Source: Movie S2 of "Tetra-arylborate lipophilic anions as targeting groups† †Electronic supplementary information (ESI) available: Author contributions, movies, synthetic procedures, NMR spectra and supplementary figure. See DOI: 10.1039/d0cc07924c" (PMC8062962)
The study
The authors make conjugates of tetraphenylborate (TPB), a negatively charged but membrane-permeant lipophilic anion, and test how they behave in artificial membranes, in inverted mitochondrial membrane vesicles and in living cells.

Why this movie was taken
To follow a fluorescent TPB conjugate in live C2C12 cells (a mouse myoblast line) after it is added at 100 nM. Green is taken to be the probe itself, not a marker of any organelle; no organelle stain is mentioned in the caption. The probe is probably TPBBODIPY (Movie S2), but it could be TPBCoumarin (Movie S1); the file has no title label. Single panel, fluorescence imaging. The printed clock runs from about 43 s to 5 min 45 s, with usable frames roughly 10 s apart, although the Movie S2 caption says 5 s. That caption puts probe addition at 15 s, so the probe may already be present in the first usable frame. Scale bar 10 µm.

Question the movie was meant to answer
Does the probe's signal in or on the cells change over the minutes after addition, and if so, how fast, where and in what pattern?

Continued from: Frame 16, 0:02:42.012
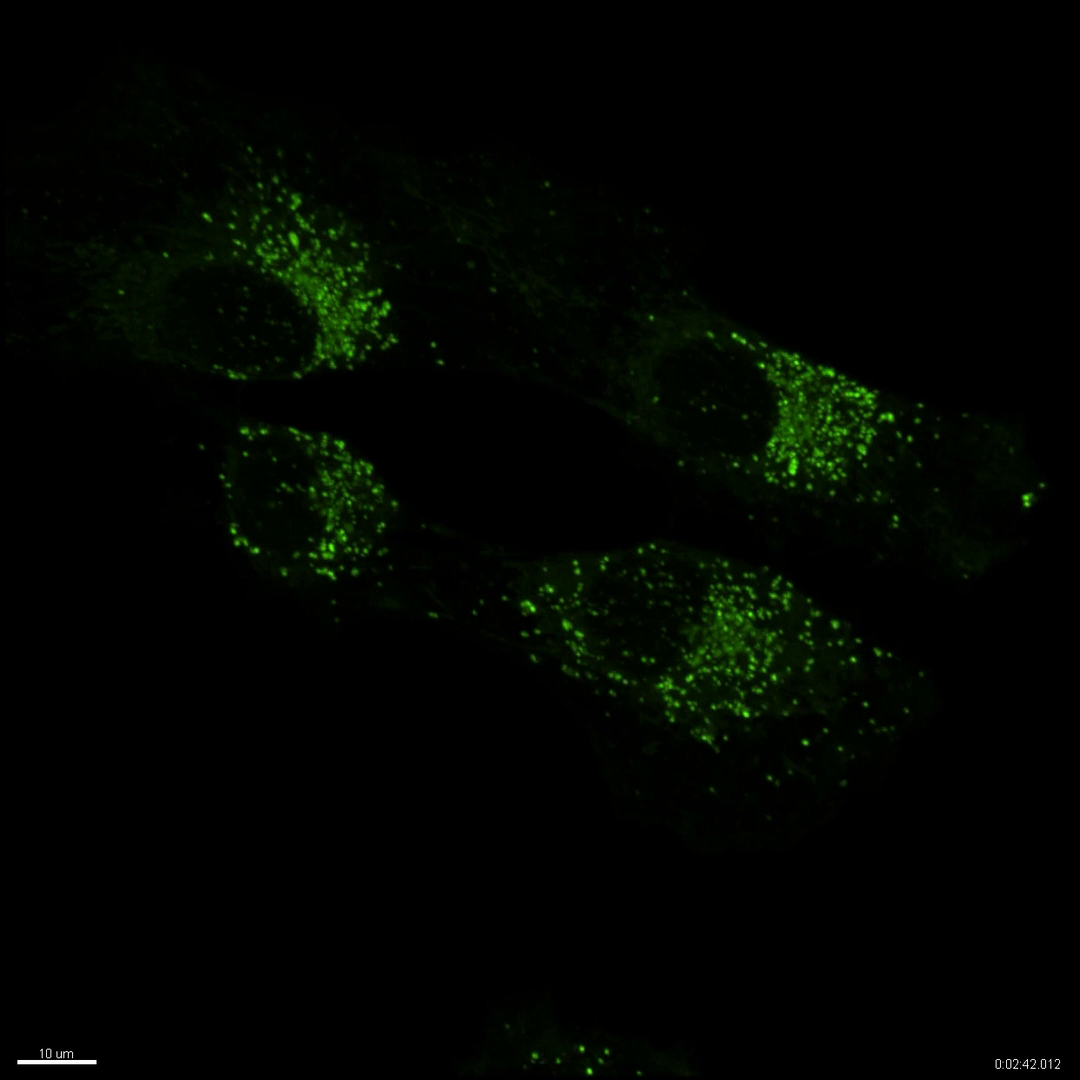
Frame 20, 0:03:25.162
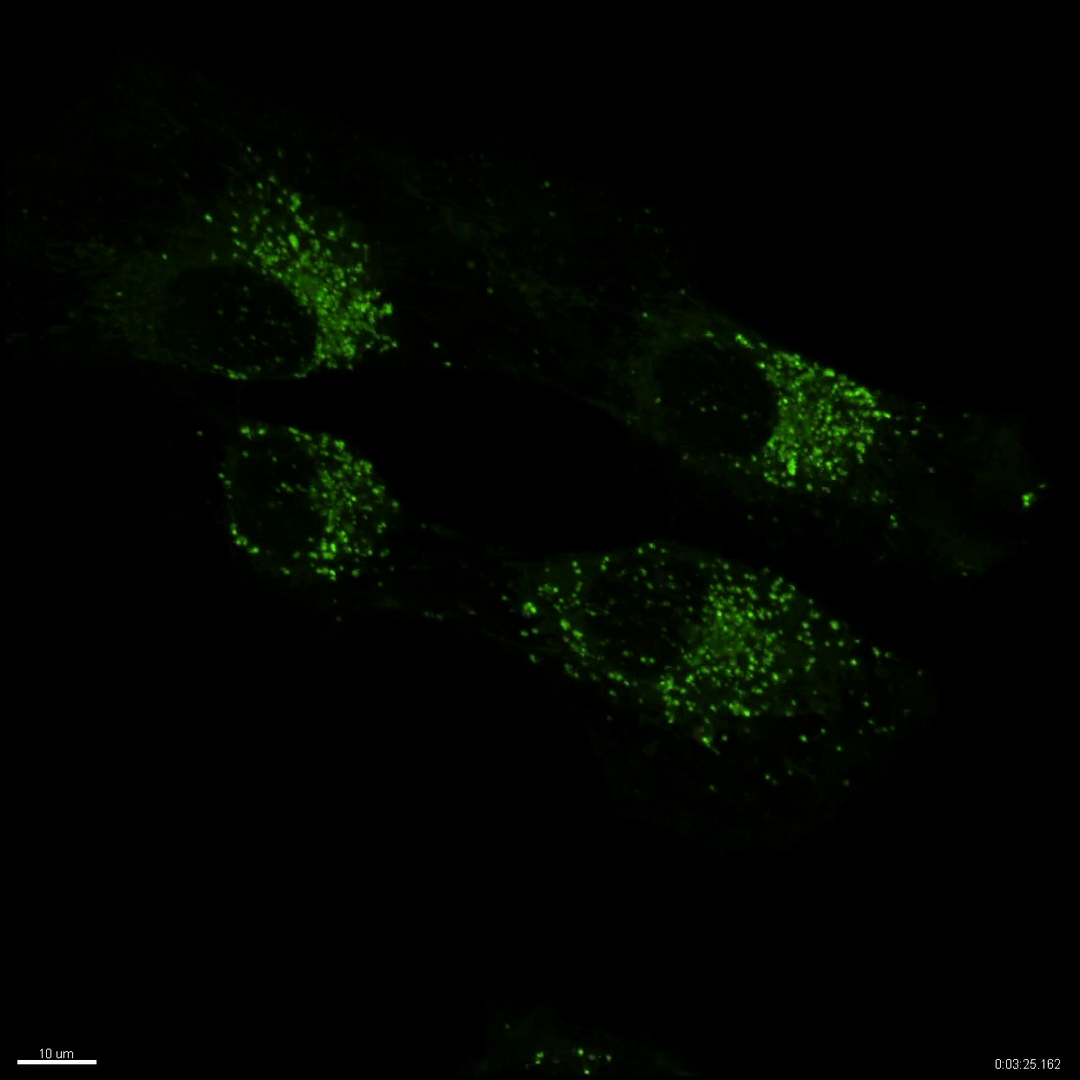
The myoblasts keep the probe where it was, with no clear net uptake or release over these 43 s. Each cell retains its juxtanuclear cluster and sparser peripheral puncta, while the nuclear interiors stay dark. Some isolated puncta, including those in the process between the two lower cells, look fainter by the end. Focus drift, compression or slight bleaching could explain that, so I would not call it efflux.

The uneven labelling persists: bright compartments stay bright without the signal evening out into surrounding membranes. This suggests either that the probe is held within them or that it exchanges quickly around a stable equilibrium. Constant brightness cannot separate these options, whereas bleaching one cluster and watching for recovery could.

The organelles remain mostly confined. One of the pair beyond the upper-left cell's cluster has shifted by just under 1 µm while its neighbour stays put, and the short row beside the right-hand cell's nucleus shifts slightly, consistent with tethering and occasional short motor-driven steps.

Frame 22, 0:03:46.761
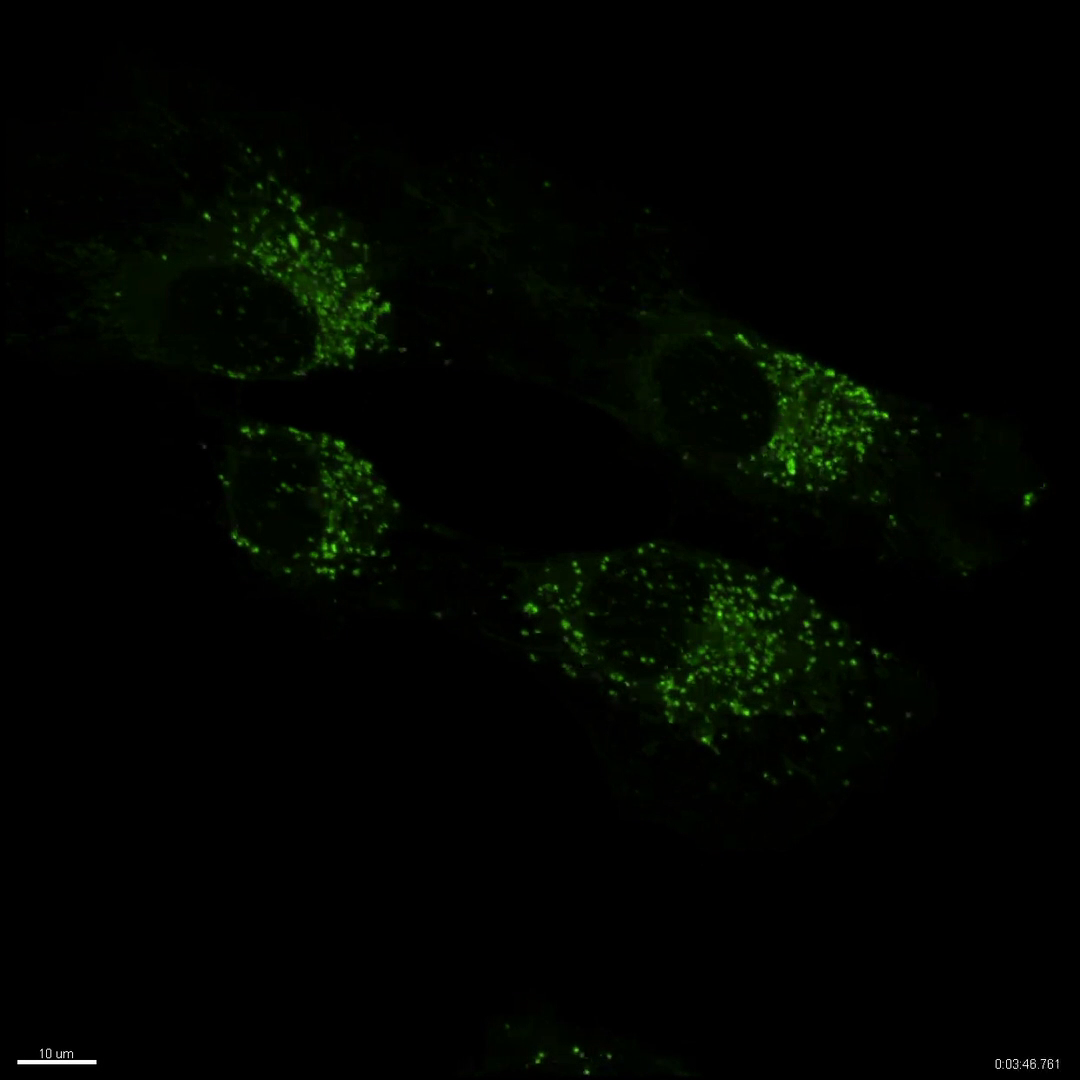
The myoblasts keep the probe in the same juxtanuclear clusters, but the signal in them has begun to fall. Over these 22 s individual puncta lose about a tenth of their brightness, in all four cells and equally for bright and dim ones, and the total from each cell drops by 6-13%. Small, isolated puncta, especially in the process between the two lower cells, fade most visibly because they start near the limit of detection. A shared, proportional loss fits probe leaving the compartments, fading of the dye, or the cells drifting slightly out of the focal plane. Bleaching alone is less likely, because under what looks like the same imaging the puncta held steady until about 3:04. The nuclear interiors stay dark, so the lost signal does not reappear there.

One compartment leaves the edge of the upper-left cell's cluster, ending about 1.3 µm farther out, with most of the shift in the first 11 s. If it is the same organelle, a short kinesin-driven run along a microtubule followed by a pause would fit, and would suit an endosome or lysosome. The pair just beyond it stays in place, so transport is probably intermittent and individual to each organelle.

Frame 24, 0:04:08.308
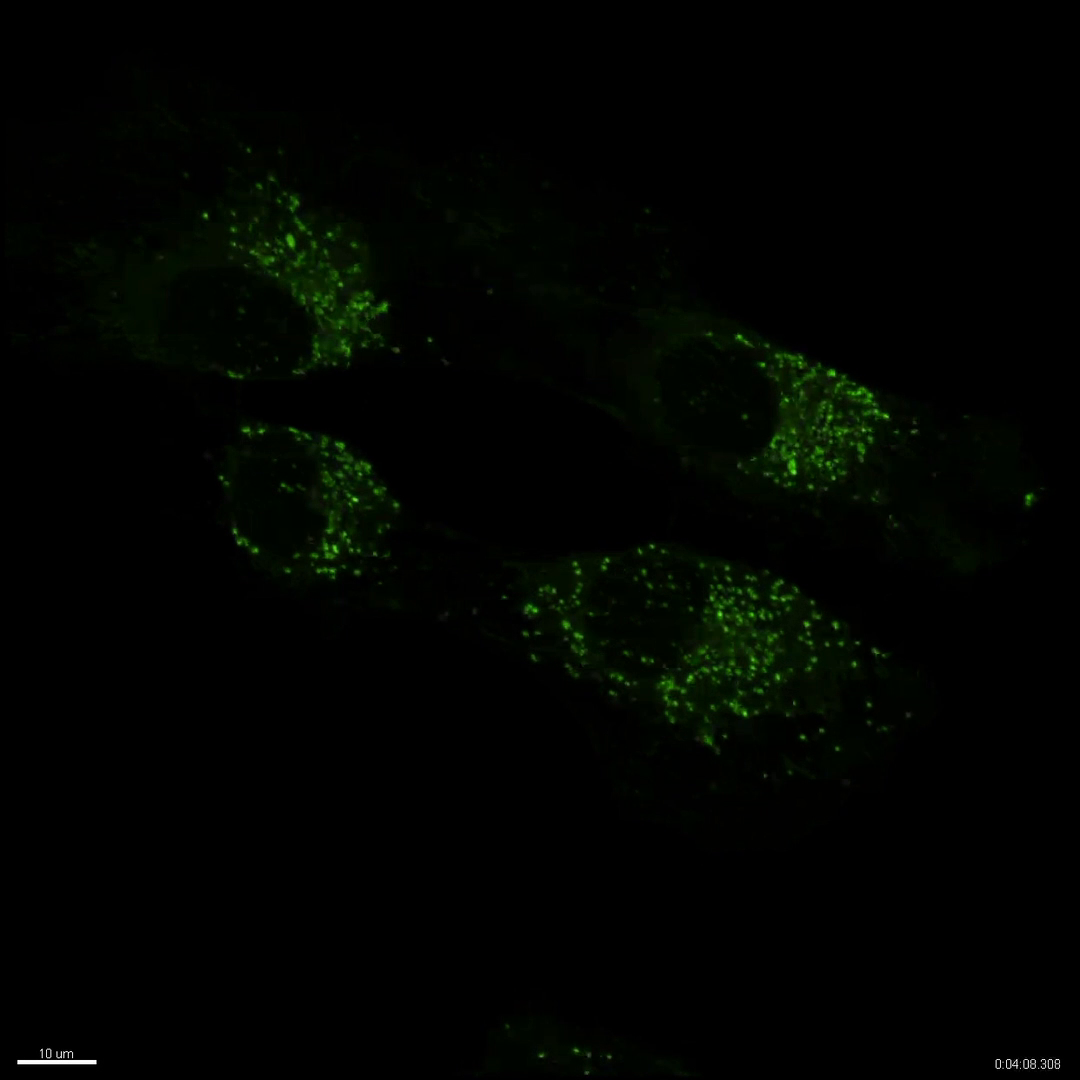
The myoblasts keep losing signal from the same juxtanuclear clusters, with no new uptake and no spread into the nuclear interiors. Puncta dim by a further 12% or so, and each cell's total by 9-17%, spread over both 11-s steps and shared by clustered and peripheral compartments. A loss this gradual and general is hard to blame on compression, leaving probe release, fading of the dye or a slow focus shift. The upper-left cell loses most and the lower large cell least, which uniform bleaching would not predict, whereas a tilted focus drift or cell-to-cell differences in release could.

Labelled compartments keep making short, independent moves. The one that had left the upper-left cell's cluster shifts back by just under 1 µm, mostly in the first 11 s, while the inner member of the pair beyond it moves inward about 1.1 µm and its partner only about 0.3 µm. The cluster itself has begun to move about 0.3 µm away from the right-hand cell, so the cell's own movement explains part of this. Reversal suits endosomes or lysosomes switching between kinesin and dynein, though tethered drift would look similar at this frame rate.

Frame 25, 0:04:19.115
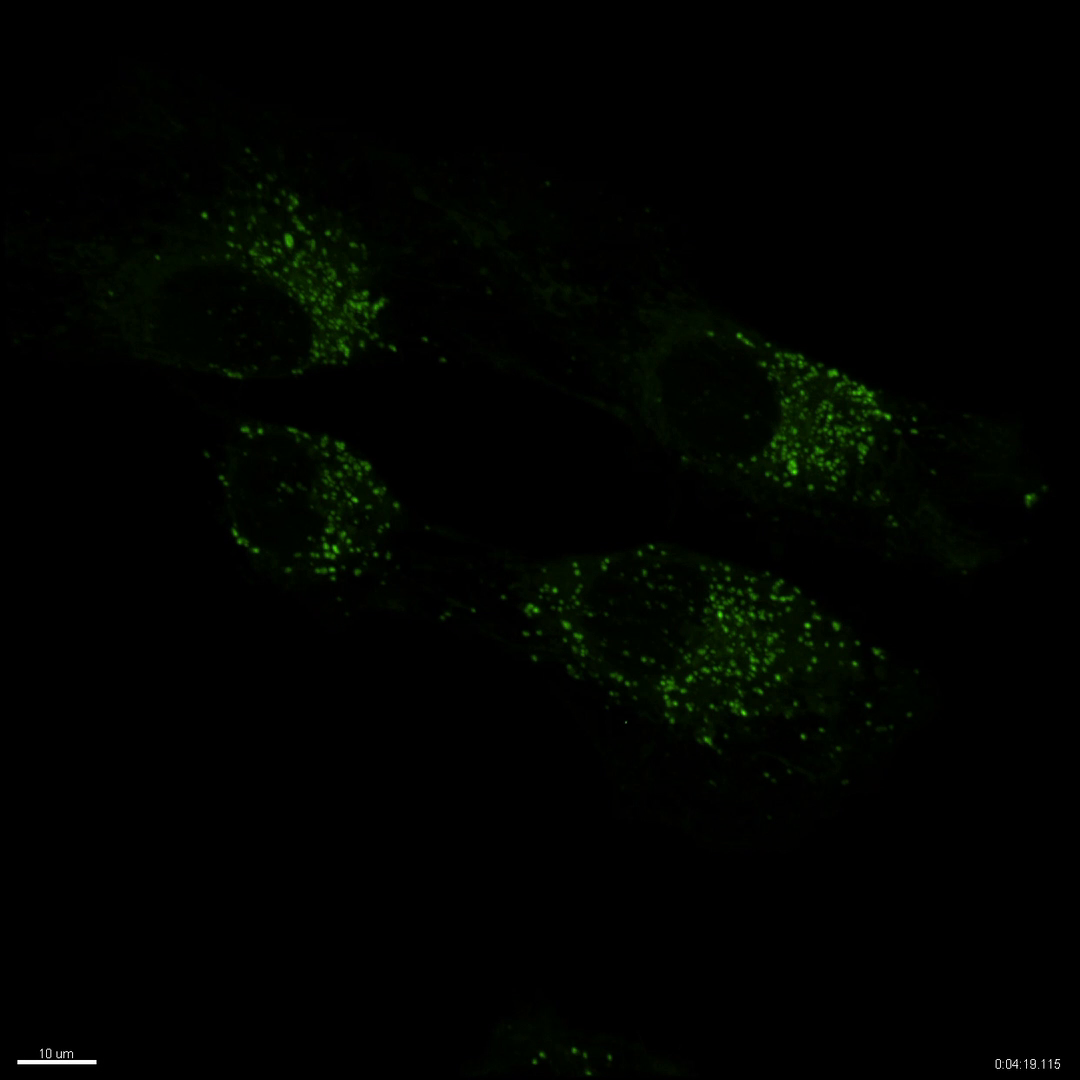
The myoblasts hold clearly less signal in the same small compartments than they did two minutes earlier. The whole view becomes cleaner at once, so this is probably another compression refresh, and it allows a fair comparison with the similarly clean view at 2:10. Individual puncta are about 30% dimmer and each cell's total is down by 23-37%, most in the upper-left cell and least in the lower large one. The fall is therefore real signal loss, although some of the faint puncta that had vanished from the process between the two lower cells return and had only been hidden by compression.

The soft juxtanuclear haze has faded along with the puncta. In the right-hand and lower large cells it falls by 29-37% where nearby puncta lose only 12-19%, so the clusters now resolve largely into separate, rounded puncta. Probe may have left Golgi-like membrane sooner than endosomes or lysosomes, but a small focus shift, which would also explain changing puncta over the nuclei, could do the same. Faint strands remain in the thin extensions, and the nuclear interiors stay dark.

Both members of the pair beyond the upper-left cell's cluster shift inward by about 0.5 µm while the cluster retreats about 0.3 µm in the same direction, so cell movement now contributes to their motion.

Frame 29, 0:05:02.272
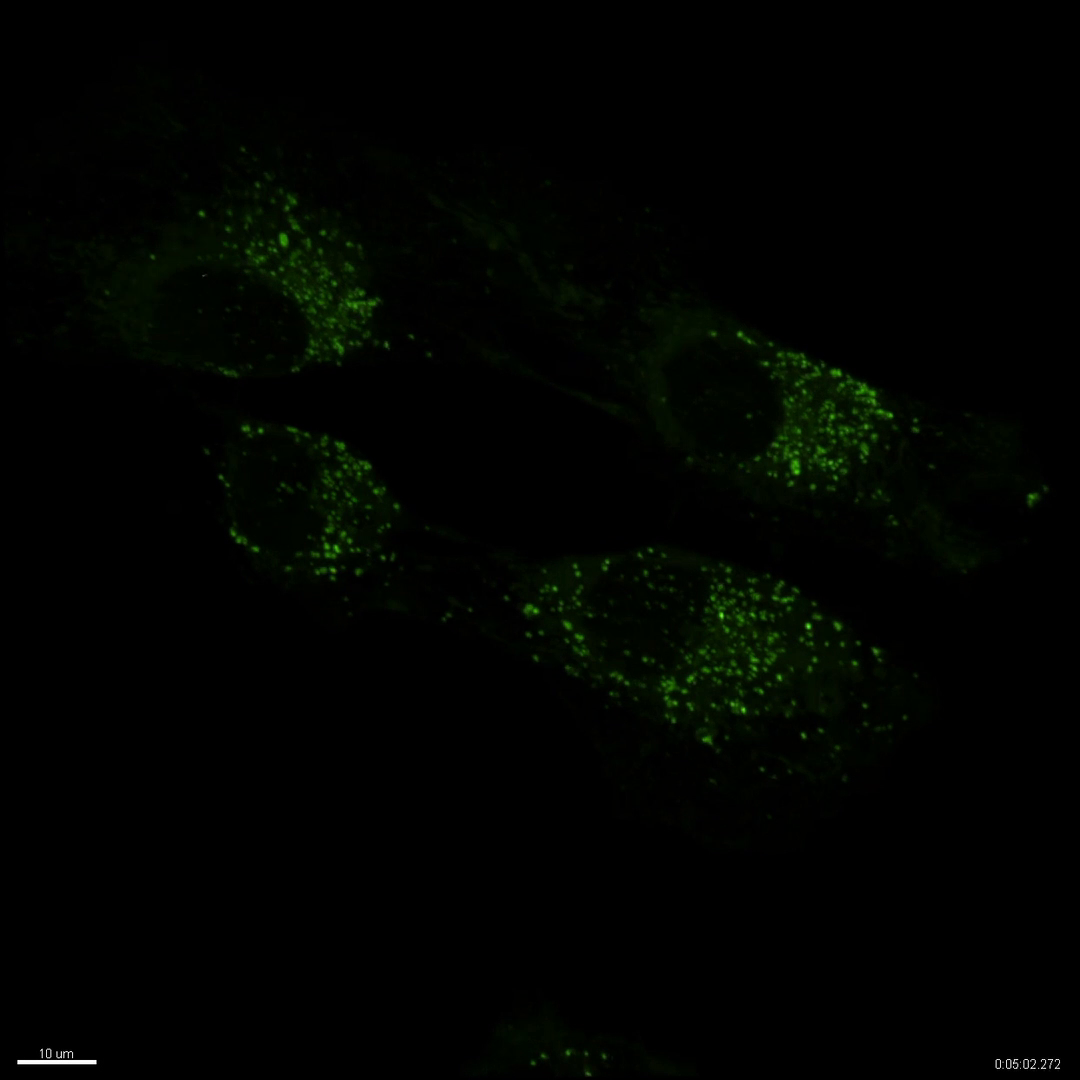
The myoblasts stop losing signal quickly: the puncta dim by only a few percent over these 43 s, after losing nearly 30% between 3:04 and 4:19. The probe may have reached a new, lower balance, or a focus shift may have settled; steady bleaching would have continued. A faint haze strengthens around the puncta and near the right-hand cell's nucleus, where most of the gain comes in one step near 4:51. A similar haze gain followed the previous refresh, and this one stays weaker than the haze before the decline, so compression filling in faint detail is more likely than slow loading of ER. The nuclear interiors stay dark.

The upper-left cell also moves: its whole cluster shifts about 0.6 µm away from the right-hand cell, which shifts about 0.3 µm the opposite way, while the two lower cells barely move, so stage drift is unlikely. Between the two upper cells, part of the thin sheet now shows as narrow strands, as if it were being drawn out. The outlying pair moves about 1.9 µm inward together, steadily and at nearly constant spacing, three times as far as the cluster. Paired motion suits thin cytoplasm drawn in by actomyosin contraction, or transport along a shared track, better than independent motor steps.

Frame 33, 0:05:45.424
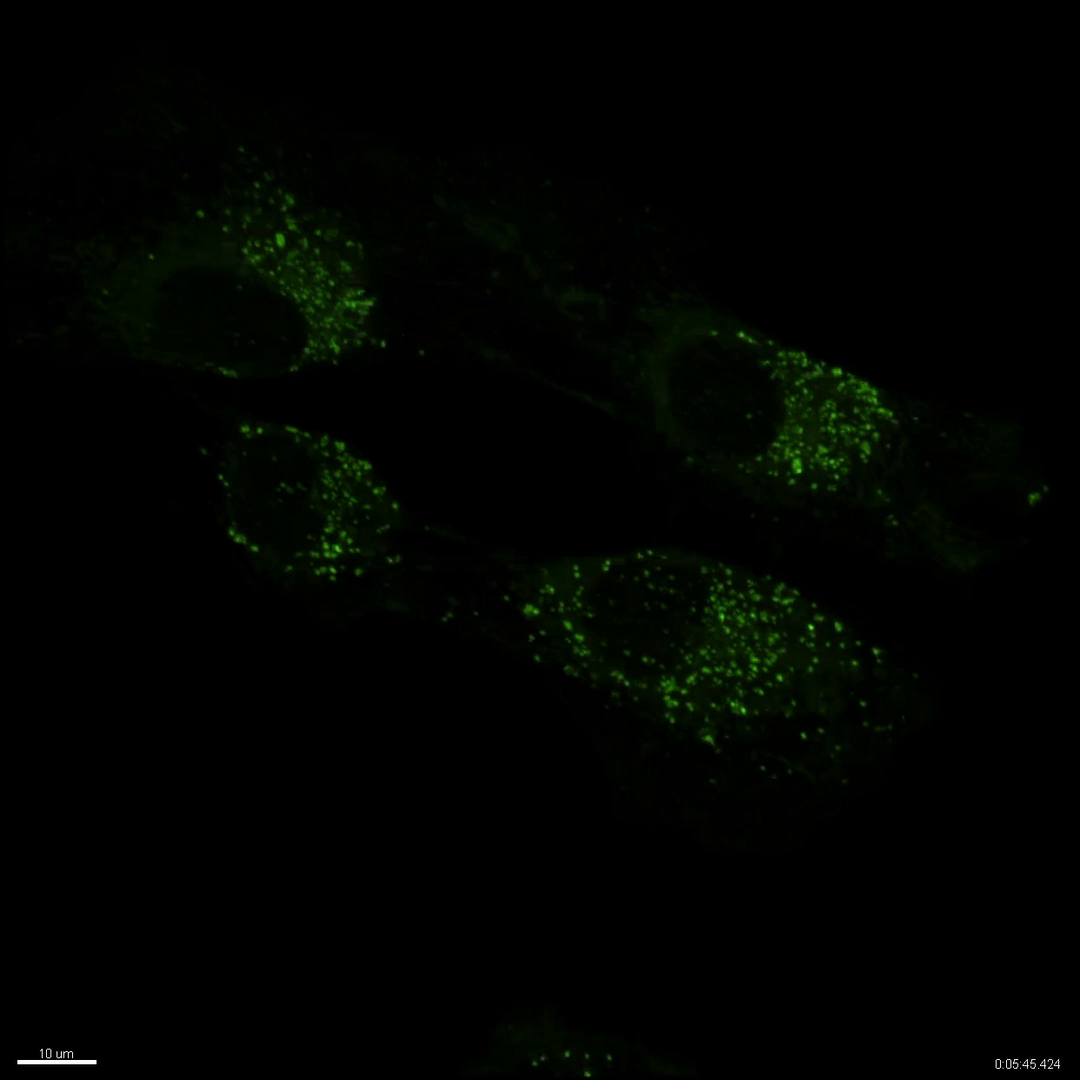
The myoblasts end the recording with the probe still concentrated in the same juxtanuclear puncta, at about two thirds of their brightness at 2:10. Over these 43 s the puncta lose only a few percent more and the haze around the right-hand cell's cluster no longer changes, so the new lower level is nearly steady. Faint puncta over the upper-left nucleus fade while bright ones persist, which compression or focus could explain.

The upper-left cell keeps retracting: its cluster moves another 0.4 µm or so in the same direction while the lower cells stay put. The outer member of its outlying pair drifts inward about 1 µm in small, even steps, as expected if contracting cytoplasm carries it; its partner moves inward too, then fades from view.

Over five minutes, the cells go from dark to selectively labelled within about a minute of probe addition, hold a plateau to about 3:04, then lose roughly a third of the signal from every compartment and settle. The compartments are probably endosomes or lysosomes, with only very faint threads that might be mitochondria and no filled nuclei. Their identity is not settled without an organelle marker, nor is the cause of the decline without a focus reference.

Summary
A lipophilic anion can enter living cells because its spread-out charge lets it dissolve in membranes, although negative plasma-membrane and mitochondrial potentials oppose its accumulation. These C2C12 myoblasts are invisible at 0:00 to 0:22, carry weak juxtanuclear signal by 43 s, and by 1:16 hold it in many puncta, densest beside each nucleus. Loading then levels off. From 2:10 to about 3:04 individual puncta keep a constant brightness; between 3:04 and 4:19 they lose nearly 30%, in all four cells, and then stay nearly level to 5:45 at about two thirds of the plateau. Nuclear interiors stay dark, no continuous plasma-membrane outline appears, and only very faint threads, perhaps mitochondria or ER, show in the thin extensions. The puncta probably are late endosomes or lysosomes, where proton pumping could leave the lumen positive to the cytosol and favour an anion, but lipid droplets remain possible. Individual puncta make short, uncoordinated moves while the clusters persist, and from about 4:00 the upper-left cell retracts slowly. A slight late gain in cytoplasmic haze resembles one that followed an earlier compression refresh, so it is poor evidence of new loading.

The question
The movie answers this largely. Signal rises from nothing to a plateau: whole-cell signal roughly triples or quadruples between 0:43 and 1:16, then gains much less. Compression blurs the exact curve but cannot produce a rise this large, so most uptake is over about a minute after the stated addition at 15 s. The pattern is juxtanuclear and scattered puncta from the start, with no inward wave, which favours direct membrane crossing over bulk endocytosis. The dark opening frames argue against autofluorescence, although a blank final frame at 5:56 shows that a time point can be empty without reflecting the cells. The later fall is real, because the equally clean 2:10 and 4:19 frames differ by 23–37% per cell. Its start after a flat minute and its end by about 4:30 do not fit steady bleaching; focus drift, probe loss or quenching remain. The paper's coumarin-conjugate movie shows slower, more even cytoplasmic labelling over several minutes, so the attached dye probably influences where the anion goes. The weak labelling of thread-like structures fits an anion repelled by the matrix, but does not measure potential.

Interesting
1. The two upper cells move apart. Between 2:42 and 5:45 the upper-left cluster shifts about 1.7 µm away and the right-hand cluster roughly 0.7 µm the other way, while the lower cells barely move. The upper-left movement starts at about 4:00, during the signal decline. This could be contraction or ordinary migration, or a response to the probe. I am sure of the movement and unsure of the cause; vehicle controls and myosin inhibition would test it.

2. In the lower large cell, a ribbon-like juxtanuclear haze, clear at 2:10 and 2:42, has mostly faded by 4:19, leaving separate puncta. The haze between puncta falls about 29% while the puncta there lose about 12%, and the right-hand cell does the same (37% and 19%). Probe could be leaving Golgi membrane sooner than endolysosomes. The fading is clear, the cause is not, because focus drift could mimic it. Uncompressed z-stacks with Golgi and LAMP1 markers would help.

3. Bright and dim puncta dim in proportion between 3:04 and 4:19, without the signal filling the nuclei or cytoplasm. This could mean net release to the medium, loss of fluorescence inside the compartments, or the cells leaving focus; puncta that do not blur make a large focus shift less likely. Reduced illumination, a focus-locked repeat, washout and bafilomycin treatment could separate these.

